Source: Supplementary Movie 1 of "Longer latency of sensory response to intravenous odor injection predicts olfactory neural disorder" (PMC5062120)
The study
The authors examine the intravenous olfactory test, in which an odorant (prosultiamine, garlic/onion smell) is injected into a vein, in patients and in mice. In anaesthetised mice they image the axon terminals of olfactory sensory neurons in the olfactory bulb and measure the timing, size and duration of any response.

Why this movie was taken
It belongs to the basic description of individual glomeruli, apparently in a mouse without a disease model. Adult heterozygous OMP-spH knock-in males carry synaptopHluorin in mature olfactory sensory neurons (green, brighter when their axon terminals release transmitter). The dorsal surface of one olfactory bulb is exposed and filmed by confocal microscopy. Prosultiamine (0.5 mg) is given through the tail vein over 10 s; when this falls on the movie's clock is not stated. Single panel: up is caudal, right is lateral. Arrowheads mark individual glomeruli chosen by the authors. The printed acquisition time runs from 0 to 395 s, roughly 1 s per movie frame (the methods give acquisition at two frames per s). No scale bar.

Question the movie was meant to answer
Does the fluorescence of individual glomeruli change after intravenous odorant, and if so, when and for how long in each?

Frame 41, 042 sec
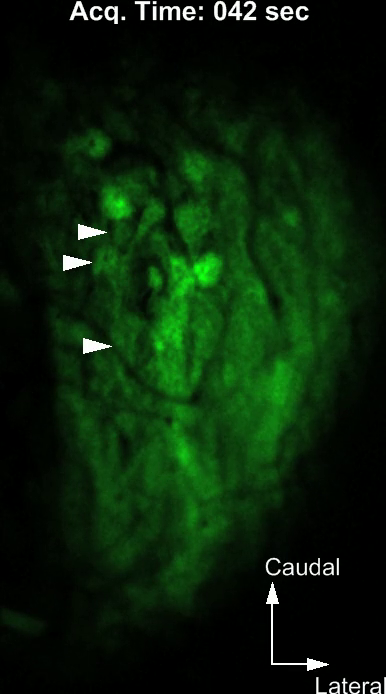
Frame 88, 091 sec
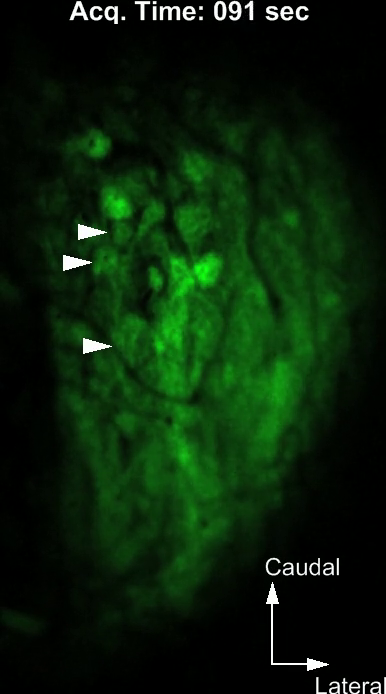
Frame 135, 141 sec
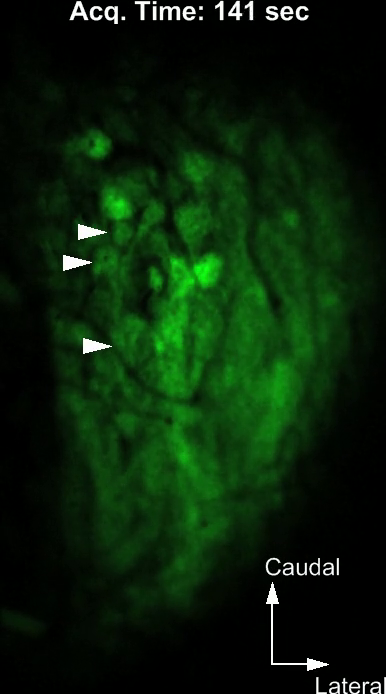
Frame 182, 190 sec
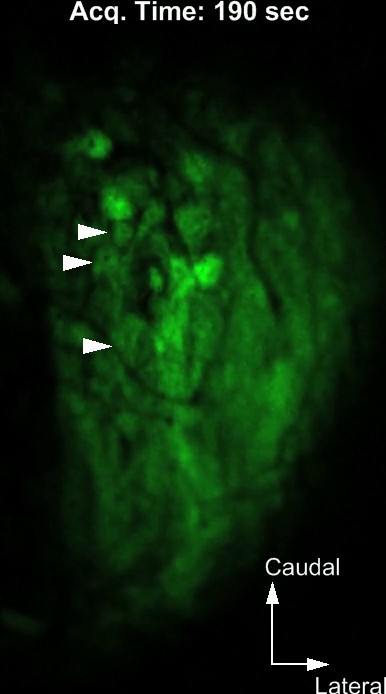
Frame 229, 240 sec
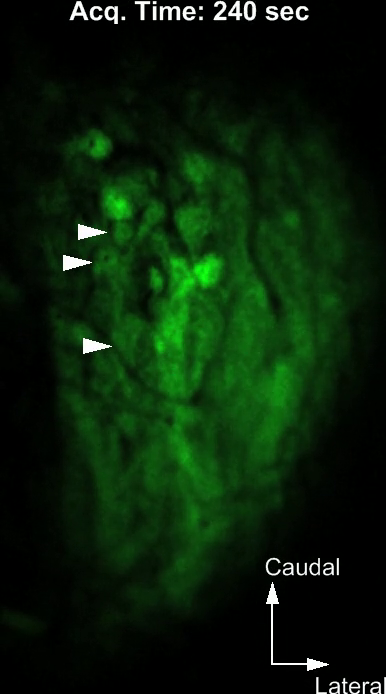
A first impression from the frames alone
First recruited, first released: glomeruli switch off in the order they switched on, which one odorant pulse with different affinities does not predict. Seen (displayed brightness, from the notes): half-rise at about 34 s (middle), 43 s (lower) and 71 s (upper); peaks at about 75, 90 and 190 s; fall through half of peak gain at roughly 195, 270 and 330 s. The order is the same in all three measures. Established: if all axon types follow one rising and falling concentration and differ only in sensitivity, the most sensitive should start first and stop last. Inference: affinity alone, which the notes favour for the rise, does not explain the whole course. Options are type-specific adaptation, different delivery times to epithelial zones, slower reporter turnover in some terminals, or a changing stimulus. On the last: reduction of prosultiamine, a thiamine propyl disulfide, frees propyl mercaptan, so late glomeruli may report a product that appears and clears later than the one driving the early glomeruli. The glomerular map would then read odorant metabolism over time. Only three marked glomeruli support the order.

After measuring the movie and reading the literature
Glomeruli start together; slow risers fade later
After an odorant was injected into the blood, the four smell-relay points measured closely in one mouse began to brighten within about four seconds of each other, and the slow risers peaked and began to dim later, but across more relay points this link is loose and largely follows from slow risers peaking late.

Two parts of the finding do not hold. First, the glomeruli are not recruited one after another: fitted onsets lie at 24-28 s in 4 of 4, and what differs is how fast they climb, almost three-fold. The authors also say onset is nearly simultaneous while durations vary. Second, the order of half-fall survives in only 5 of 9 combinations of region size and bleaching correction.

What does hold is narrower. Middle, lower and upper glomeruli keep their order in half-rise, peak and the first fifth of the fall in 9 of 9 combinations; raw peaks are 76, 92 and 191 s, with the ring at 189 s. Nothing drifts, defocuses or saturates enough to cause this.

Across 24 glomeruli of movie 1, slower risers peak later in 185 of 207 pairs and half-fall later in 143 of 198. In movie 2 the figures are 327 of 351 and 240 of 310 in the open bulb, but 17 of 34 at half-fall in the occluded bulb. Much of this is built in, since a slow riser must peak late: how fast a glomerulus rises does not predict how long it takes to fall in movie 1, and shuffled fall durations reproduce most of the correlation. Exceptions are plain: 4 of 13 fast risers in movie 1 and 6 of 15 in the open bulb fall later than the median, and the paper plots fast risers that last longest (Supp Fig. 3 g2; Fig. 5j open g3). Duration ranks also change between two injections.

The cause is untested. A toy model shows that different time constants on one pulse give the marked order, whereas affinity alone reverses the fall, so the reader's logic is sound. Yet fits to the real traces do not separate the two. Glomerulus-specific speed mixed with sensitivity is my best account (about 50%, inference). A late metabolite is unlikely, because slow glomeruli start with the rest and climb fastest at 38-49 s, and the paper cites mercaptan in human breath peaking within about 60 s; mouse chemistry was not measured. With fewer receptor neurons the whole-bulb response starts later and ends sooner (Fig. 6), the opposite pairing.

Figure 3 appears to plot this bulb, with the fast g2 shortest and the slow g1 longest. Slow rise with slow recovery is known for retronasal odour (PMC3626767), and glomerulus-specific rise times and durations are known from an abstract (PMC3240484). What remains is a loose, unstated relation in two movies.

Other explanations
Glomerulus-specific adaptation alone, about 20%: for, open g1 in Fig. 5j peaks and sags within ~120 s while open g3 in the same bulb stays on a plateau; against, not separable from reporter kinetics.
Different uptake or delivery to epithelial zones, about 15%: for, uptake could change rise speed; against, common onset (paper).
Bleaching or background alone, about 5%: for, half-fall order survives in only 5 of 9 conditions, and authors' corrected Fig. 3 puts g3 and g4 level (~52 bins); against, peak and 80% fall order 9 of 9.
Late metabolite driving the late glomeruli, about 5%: against, upper and ring start with the others and climb fastest at 38-49 s, and the paper cites mercaptan in human breath peaking within about 60 s; mouse chemistry was not measured, so it is not excluded.
Affinity alone, about 5%: against the marked order (toy simulation), yet not rejected by the trace fits. At the whole-population level, fewer receptor neurons give later onset AND shorter duration (Fig. 6n-p), the threshold-like direction opposite to this finding.

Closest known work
Nearest opened: PMC5062120 (source): same bulb, same onset, variable durations plotted; left as new is only the loose link from rise speed to peak and early fall.
PMC3626767 (opened, passages): spH mice, retronasal odour gives slower rise and slower recovery together than orthonasal, in one glomerulus; compares routes, not glomeruli.
PMC13684750 (2026 preprint, opened, passages): nasal metabolites give delayed responses in some glomeruli not explained by sensitivity; 50-200 ms lags, inhaled odours, not minutes.
PMC3240484 (not opened, abstract): odour- and glomerulus-specific latencies, rise times and durations of receptor-neuron input.
PMC8059884 (not opened, abstract): diverse onset and duration of glutamate input.
Spors et al. 2006, PMC6674558: reference-list lead, could not be opened.

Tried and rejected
Drift, focus, saturation as causes. Three corrections x three radii. Own-time-constant vs own-affinity fits: indistinguishable. Shuffle null: coupling mostly from late peaks. Pair counts with and without slow drifters. Searches on intravenous odorant, prosultiamine/mercaptan, adaptation and metabolism found no exact relation. Not runnable: dose series, breath chemistry, reporter control, authors' 140 corrected traces.

